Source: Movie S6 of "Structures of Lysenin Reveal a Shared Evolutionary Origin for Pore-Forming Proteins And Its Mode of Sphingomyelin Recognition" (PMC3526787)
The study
The authors study the structure of lysenin, a pore-forming protein from Eisenia fetida that binds the membrane lipid sphingomyelin, and test lysenin variants with single or double alanine substitutions on lipids and on live cells.

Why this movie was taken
It is one of a set in which wild-type or mutant lysenin is added to live Jurkat cells (human T-cell line); here the variant is Gln117Ala. Red is CellMask PM Orange, a cell membrane marker. Green is SYTOX Green, a nucleic acid dye that does not cross intact membranes. Red and green overlap looks yellow; grey is transmitted light (DIC). Single panel, confocal, 63x objective, 37°C. Scans were taken every 13 s and lysenin was added about 1 min into the sequence; wild-type was used at about 1 µg/ml. The interval between the frames of this file is not certain; no clock or scale bar is visible.

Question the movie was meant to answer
Does this lysenin variant change the cells' permeability to the dye, and if so, when and in how many cells?

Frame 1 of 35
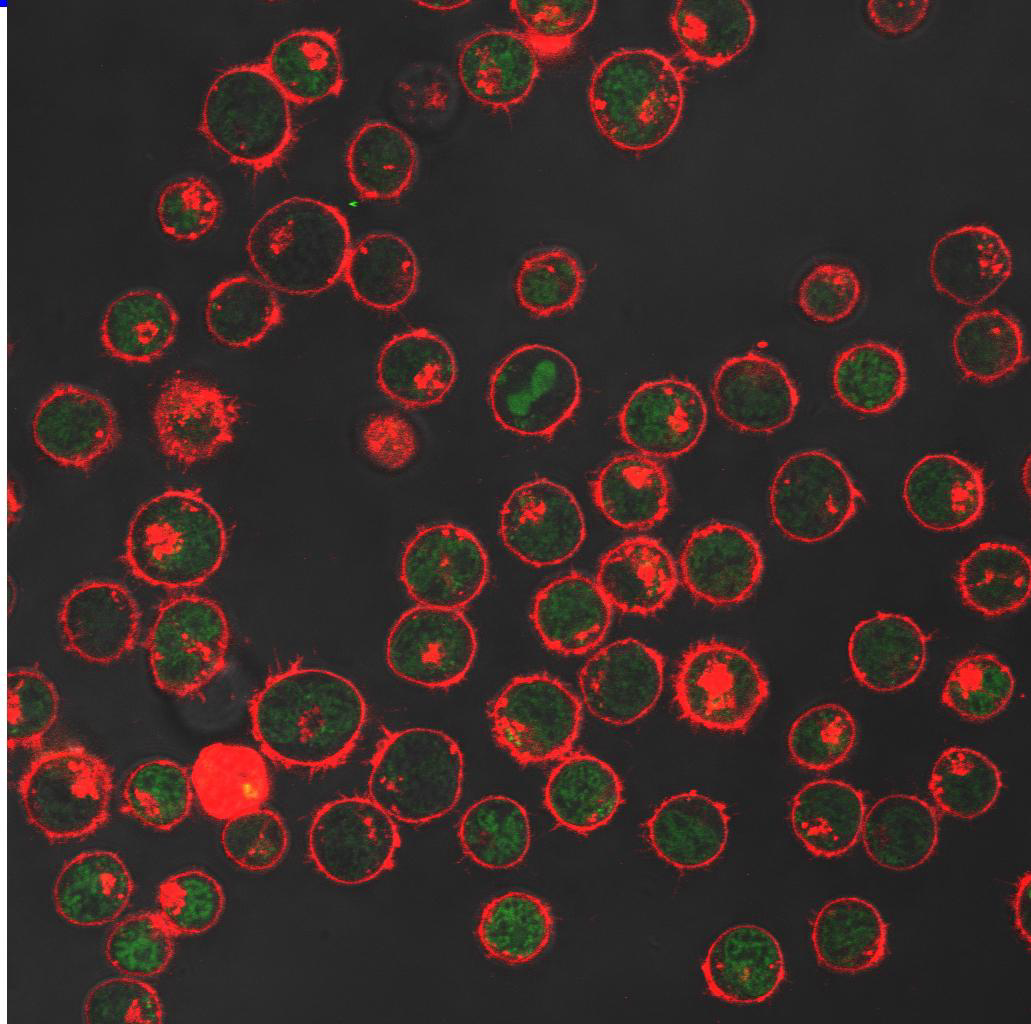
These Jurkat T cells depend on their plasma membrane to keep large charged molecules out, and its outer leaflet is rich in sphingomyelin, the lipid lysenin recognises. In other work, bound lysenin monomers assemble into nine-membered rings that insert a β-barrel [PMC4823867] wide enough to let the nuclear dye propidium into Jurkat cells [PMC7290483]. SYTOX Green should then reach the nucleus and brighten on nucleic acid. The experiment asks whether Gln117Ala can still complete that sequence of binding, assembly and insertion; dye entry reports only the final outcome.

The cells now appear to be at baseline, before toxin is expected. Most are round, with continuous CellMask rims bearing fine microvillus-like projections. CellMask also marks clusters inside many cells, often to one side of the nucleus, probably endocytosed membrane in recycling compartments.

The SYTOX baseline is low but not zero: nearly all cells show faint, mottled nuclear signal. In one dividing cell it lies on a single condensed chromatin bar with a slight waist, probably a metaphase plate seen edge-on, which argues for some DNA-bound dye rather than autofluorescence alone. Slow uptake displayed at high gain could explain this, so permeabilisation must be judged as a rise above it. One cell is flooded with CellMask throughout, suggesting it was already damaged or dead.

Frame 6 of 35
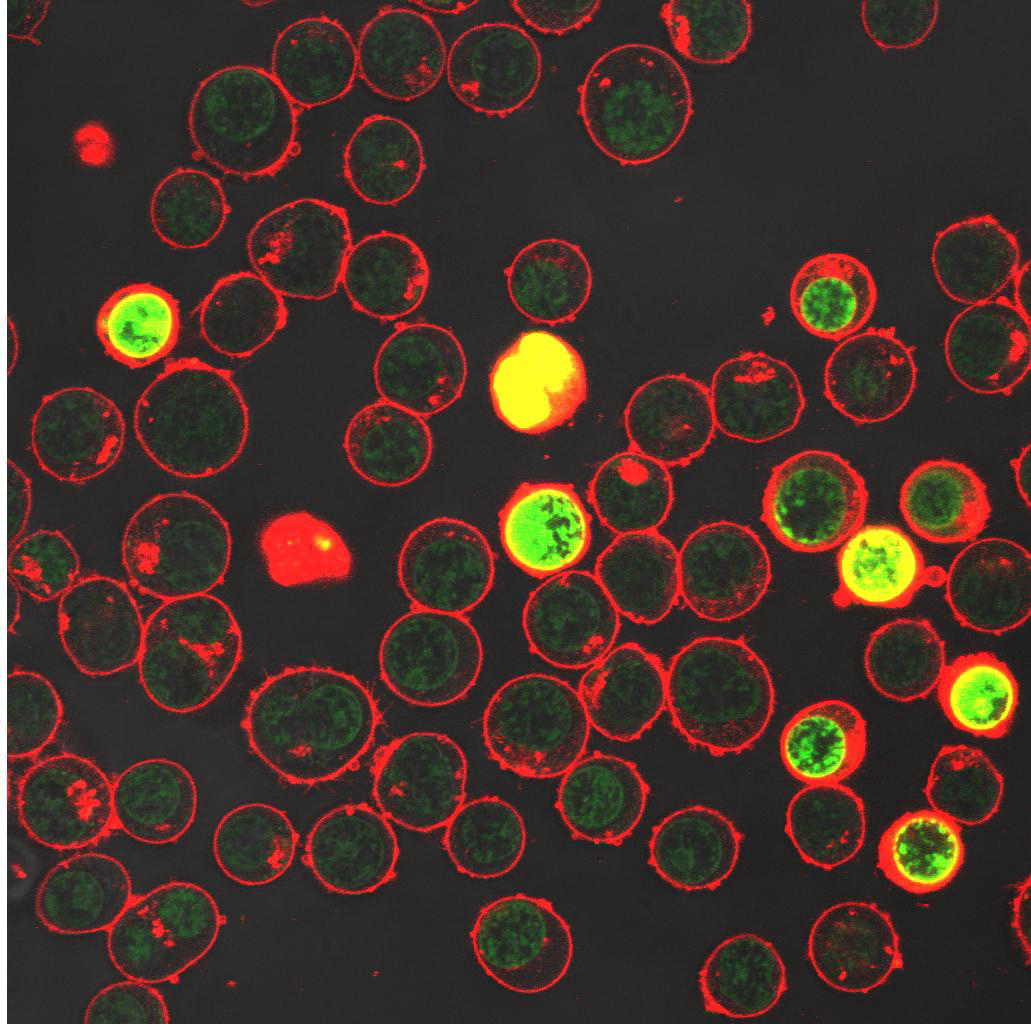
Gln117Ala lysenin probably still forms pores: about ten of some sixty cells have lost their barrier to SYTOX. Toxin probably arrived around frame 3, when loose cells shifted; one cell brightened by frame 4, several by frame 5, and more by frame 6. The dividing cell went from faint to saturated within one frame interval, so failure can be abrupt while the population is asynchronous, perhaps because cells differ in accessible sphingomyelin or reach enough assembled pores at different times. Its SYTOX now covers about four times the area of the chromatin bar; with no nuclear envelope, dye may be binding loosened chromosomes and RNA around them, although glare from the saturated signal adds to the spread.

In failing cells CellMask also floods the cytoplasm, presumably reaching internal membranes. Some nuclei brighten first at the rim or on one side, as if DNA traps dye as it enters.

Most other cells keep baseline SYTOX but look larger and smoother, with fewer microvilli and smaller CellMask clusters. They may be swelling as pores too few to pass visible dye leak ions, drawing on membrane folds; a focus shift at frame 4 explains part of this.

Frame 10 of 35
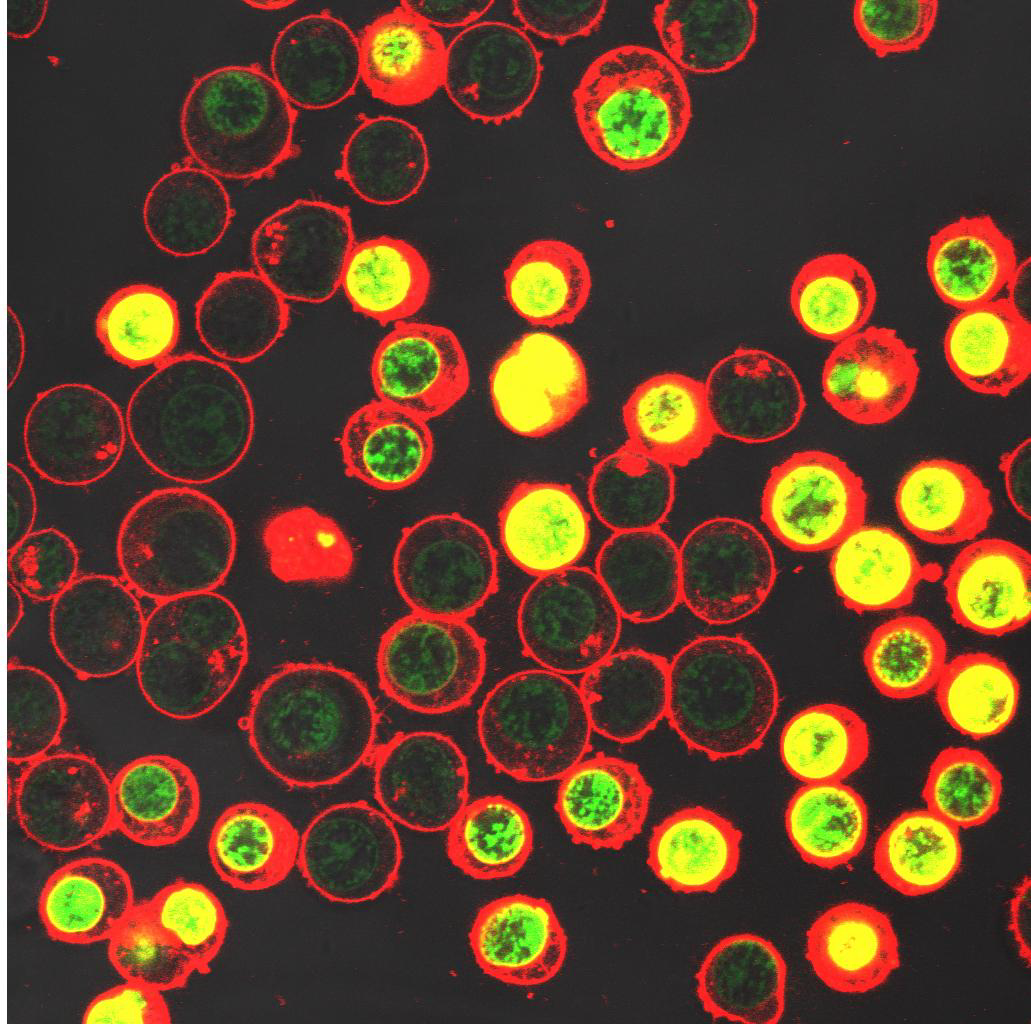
Permeabilisation has spread to about 35 of some 65 cells, so Gln117Ala still opens membranes to SYTOX in most of the population, probably through assembled pores. New cells fail in every frame, and many join by frame 9. Failure looks cell-autonomous: one intact cell stays dark while touching a neighbour that fills.

Most failures are slower than that of the dividing cell: many cells take two or three frames to go from dim to saturated. CellMask floods the cytoplasm as SYTOX first outlines the nucleus, then the chromatin brightens. Dye probably keeps entering and accumulating on DNA. The late CellMask-like signal within nuclei may be SYTOX bleed-through rather than membrane dye.

No filled cell dims, but bound SYTOX would hide any resealing. Some remaining dark cells, mainly in the left and central clusters, have widened further and stayed smooth, supporting swelling before dye entry. Whether they are resistant or merely delayed remains open.

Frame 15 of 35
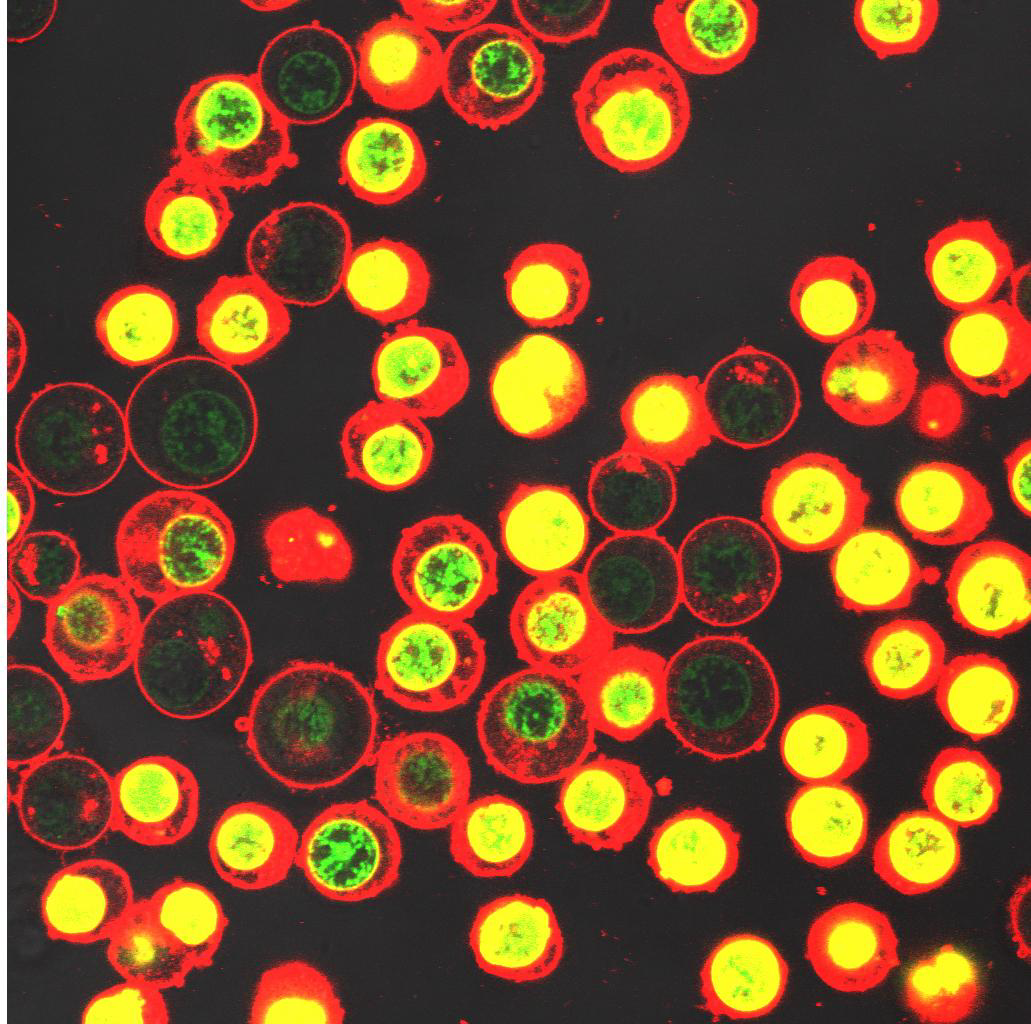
Gln117Ala lysenin keeps opening Jurkat membranes, with roughly 50 of some 70 cells now SYTOX-filled and failures still occurring in every frame. About fifteen mostly in-view cells stay dim, so the slower cells were largely delayed rather than resistant.

Swelling before dye entry gains support, although its size differs between cells: a dark cell in the central cluster widens by about 12–18%, one in the left cluster by about 11%, and one in the upper cluster by about 6%, all with smooth rims. Small ion-permeable lesions, or too few pores for visible SYTOX uptake, could let salt and water in.

Failure then varies in order. In one lower central cell, CellMask hazes the cytoplasm and nuclear area while SYTOX is still weak, so SYTOX bleed-through cannot explain all the CellMask signal there. A larger neighbour's nucleus narrows by about 10% before SYTOX brightens strongly at frame 15, perhaps from ionic changes compacting chromatin, although a shifted optical section could contribute. Filled cells mostly keep brightening, consistent with continued dye binding to DNA.

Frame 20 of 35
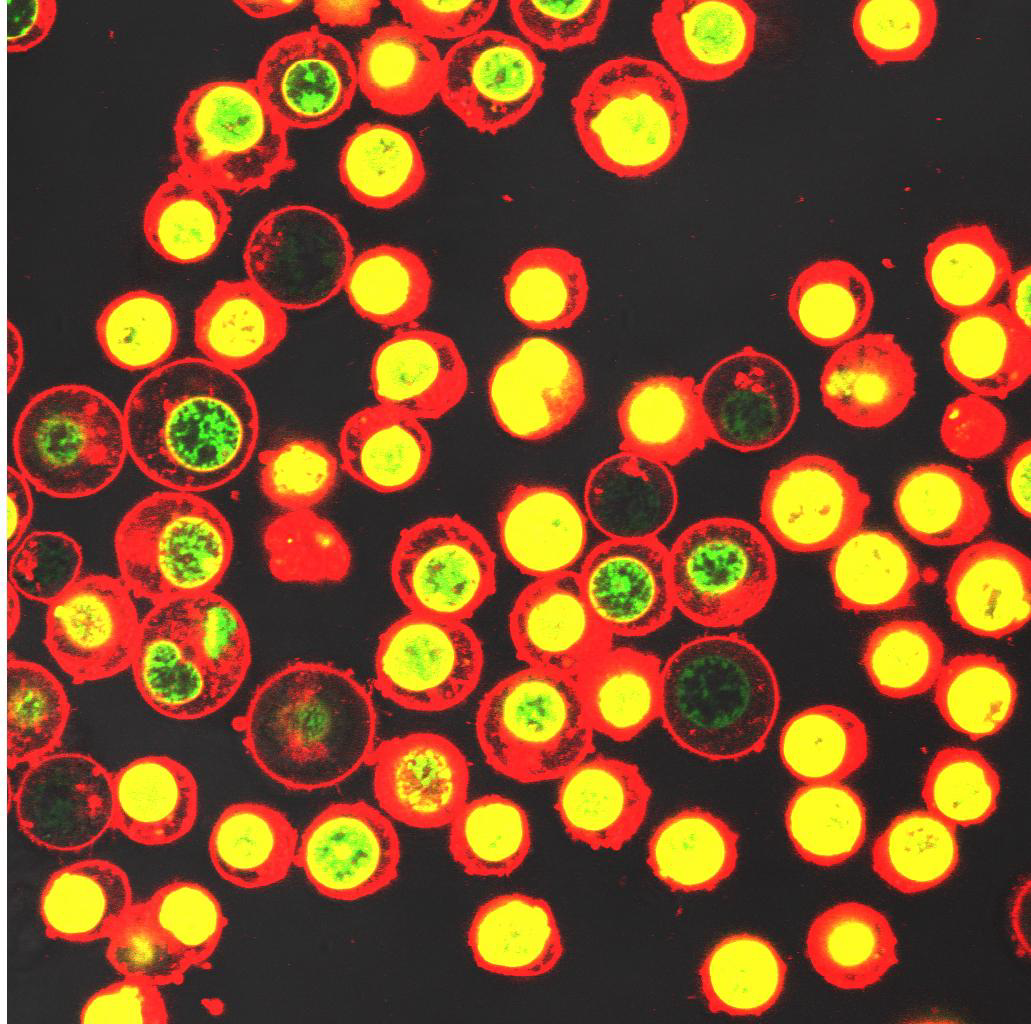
Gln117Ala lysenin has now opened most of the delayed cells: about nine lose their SYTOX barrier in this interval, leaving six or seven clearly dark, mostly smooth-rimmed and swollen. One SYTOX-positive cell appears beside the long-damaged cell at frame 18, but it probably settled into view already permeabilised.

Nuclear contraction accompanies failure in many cells. In the largest cell of the left cluster, the nucleus narrows by about 10%, losing roughly a fifth of its profile area, as SYTOX rises over frames 17–20, while the cell outline stays wide. Other failing cells repeat this at their own times, so a common focus shift is unlikely; in other work divalent cations compact chromatin in permeabilised cells [PMC3694102], and their entry may be doing so here.

In a nearby cell, a small nuclear mass brightens first, then the larger nucleus indents and lights at its rim, so dye reaches or labels the two compartments unequally. Below it, a hazy cell fails only slowly: CellMask gathers around its nucleus, which keeps shrinking, while SYTOX rises slightly and stays far below that of filled cells. Its lesions may pass little dye, or its nucleus may be leaving the optical section.

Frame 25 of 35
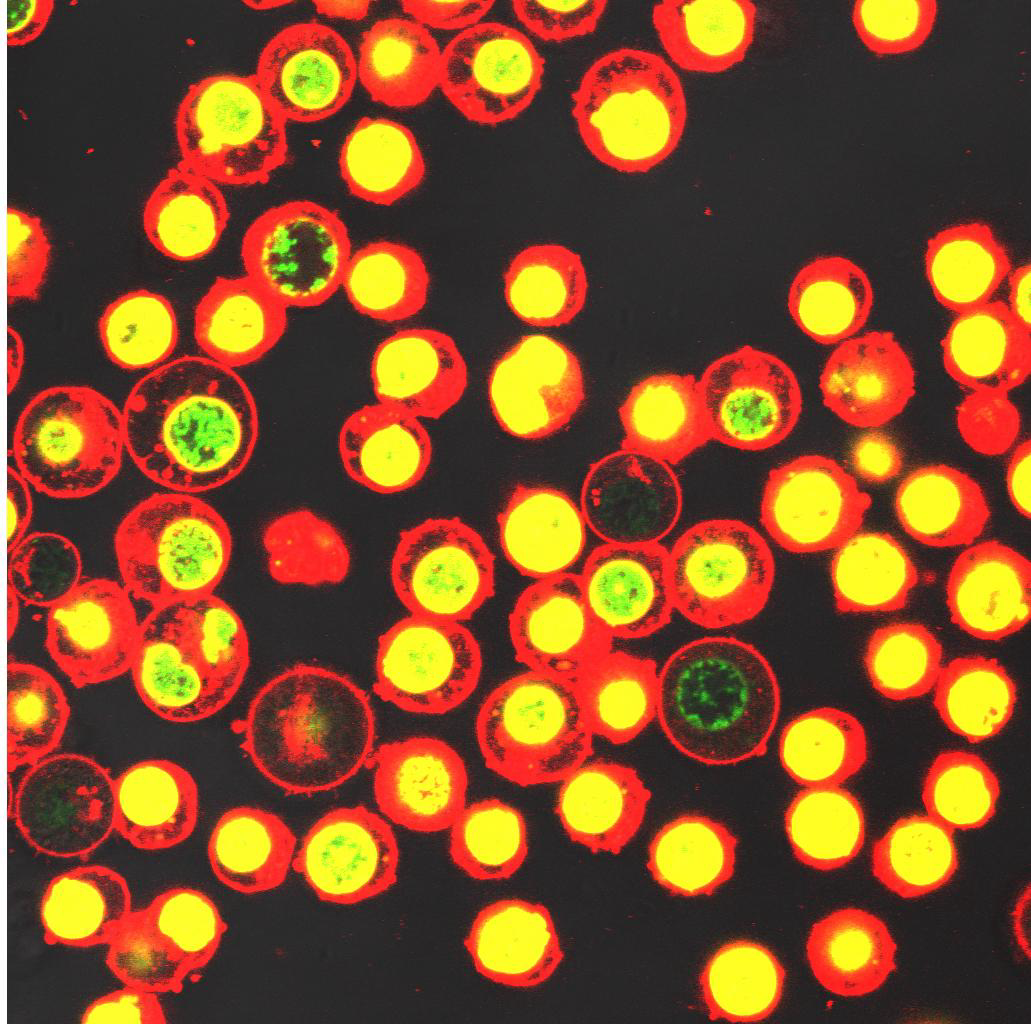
Gln117Ala lysenin is now opening the last resistant-looking cells: three of the six dark ones lose their SYTOX barrier, leaving three clearly dark plus the hazy dim cell. The slowest cells were therefore mostly delayed, and one holdout in the central cluster has widened by about 10%, consistent with continued ion leak and water entry.

The three failures differ. In the upper cluster, CellMask floods the cytoplasm at frames 22–23, then SYTOX collects in patches around a nucleus that stays wide with a dark interior. Chromatin has probably gathered at the nuclear edge, and contraction is therefore not obligatory. In the lower centre, SYTOX climbs slowly over several frames in a nucleus of nearly constant width while CellMask barely enters the cytoplasm, perhaps because fewer pores are open. In the third cell, at right centre, the nucleus is already narrowing before CellMask entry and a steep SYTOX rise at frame 23, so ions may act on chromatin before much dye gets in.

The hazy cell's nuclear signal shrinks and fades beneath a growing CellMask clump from frame 22; its nucleus may be moving out of the section, so its dye entry can no longer be read. One filled cell leaves the left-central area at frame 21; already-bright cells that appear elsewhere probably drifted in and are not new failures.

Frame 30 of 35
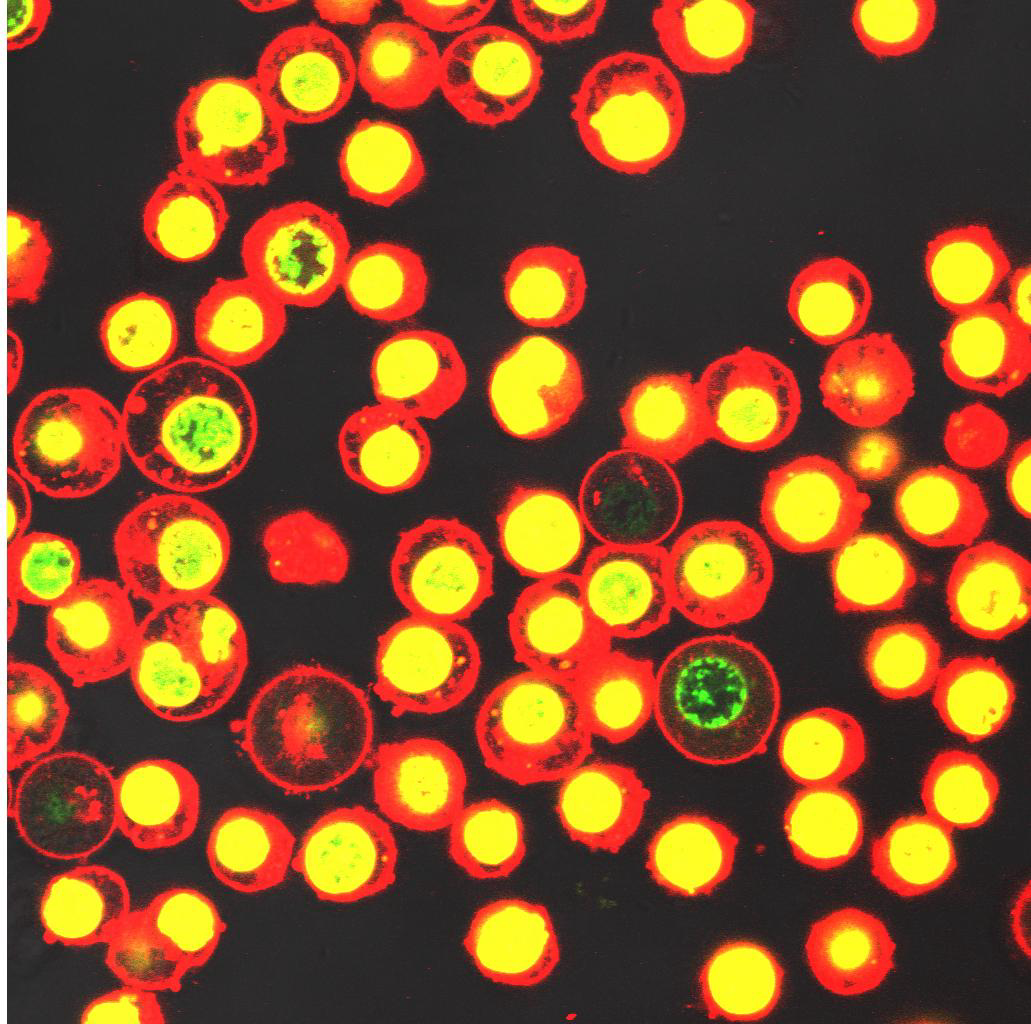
Gln117Ala lysenin opens one more late cell, leaving two unfilled cells plus the hazy dim one, so permeabilisation is nearly complete in this field but the last few cells are slow. The small dark cell at the left edge keeps its barrier through frame 26. Patchy SYTOX then appears across its nucleus at frame 27, most of it is bright by frame 28, and the remaining dark gaps largely fill by frame 30. Late failure can therefore still be fast.

The lower central cell, by contrast, only creeps upward over the same interval. Its chromatin network brightens while its cytoplasm stays nearly clear of CellMask, as expected if fewer pores or a smaller lesion limit dye entry. In the upper cluster cell, SYTOX spreads inward from the nuclear edge and shrinks the dark interior, so that space was probably partly chromatin not yet stained rather than empty, softening my earlier reading.

The two holdouts stay swollen and smooth but are no longer fully stable. In the lower left one, SYTOX gathers in a small nuclear patch that brightens by about two-thirds; in the central one, the nucleus narrows by nearly a tenth and brightens slightly. Both remain far below filled cells, so a slow leak probably precedes any abrupt failure.

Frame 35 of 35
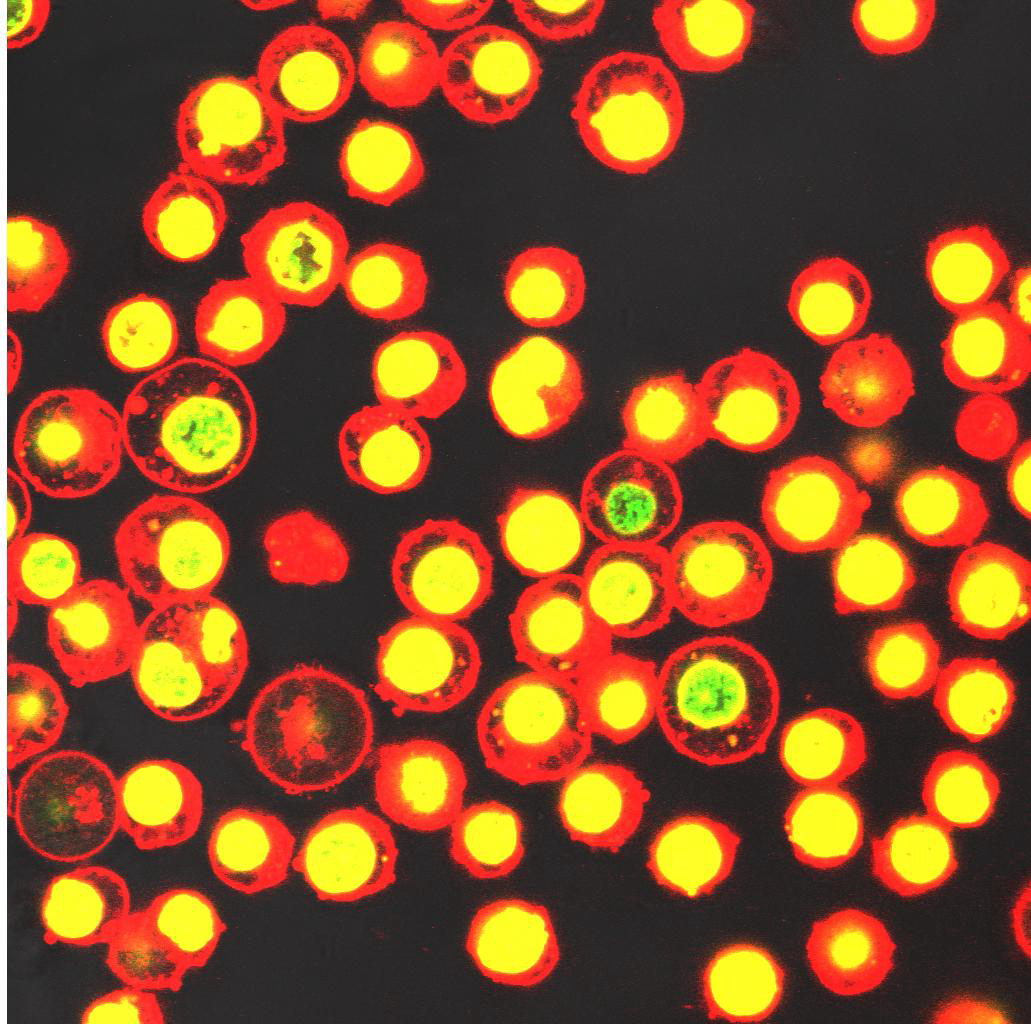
Gln117Ala lysenin opens one of the two remaining holdouts, the long-swollen cell in the central cluster. Its SYTOX creeps up through frame 33, then climbs sharply by frame 34. The nucleus has already narrowed by about an eighth since frame 25 when the steep rise comes, so contraction leads the main dye entry rather than following it. The cell outline narrows only slightly, so it had probably swollen on ion leak long before its barrier to dye failed.

In the lower central cell, SYTOX steps up at frame 31 and fills more of the chromatin network as the nucleus narrows slightly, and CellMask now thickens the rim and speckles the cytoplasm. Its earlier clear cytoplasm therefore reflected slow or delayed dye entry, not lasting exclusion. In the upper cluster cell, the unstained nuclear gap keeps shrinking.

Only the lower left holdout remains largely unfilled, plus the hazy dim cell. Even the holdout is leaking slowly: its small nuclear SYTOX patch is about twice as bright as at frame 25, and CellMask is spreading through its cytoplasm. This variant thus permeabilises nearly every cell, with widely staggered onset; its potency relative to wild-type cannot be judged from this movie alone.

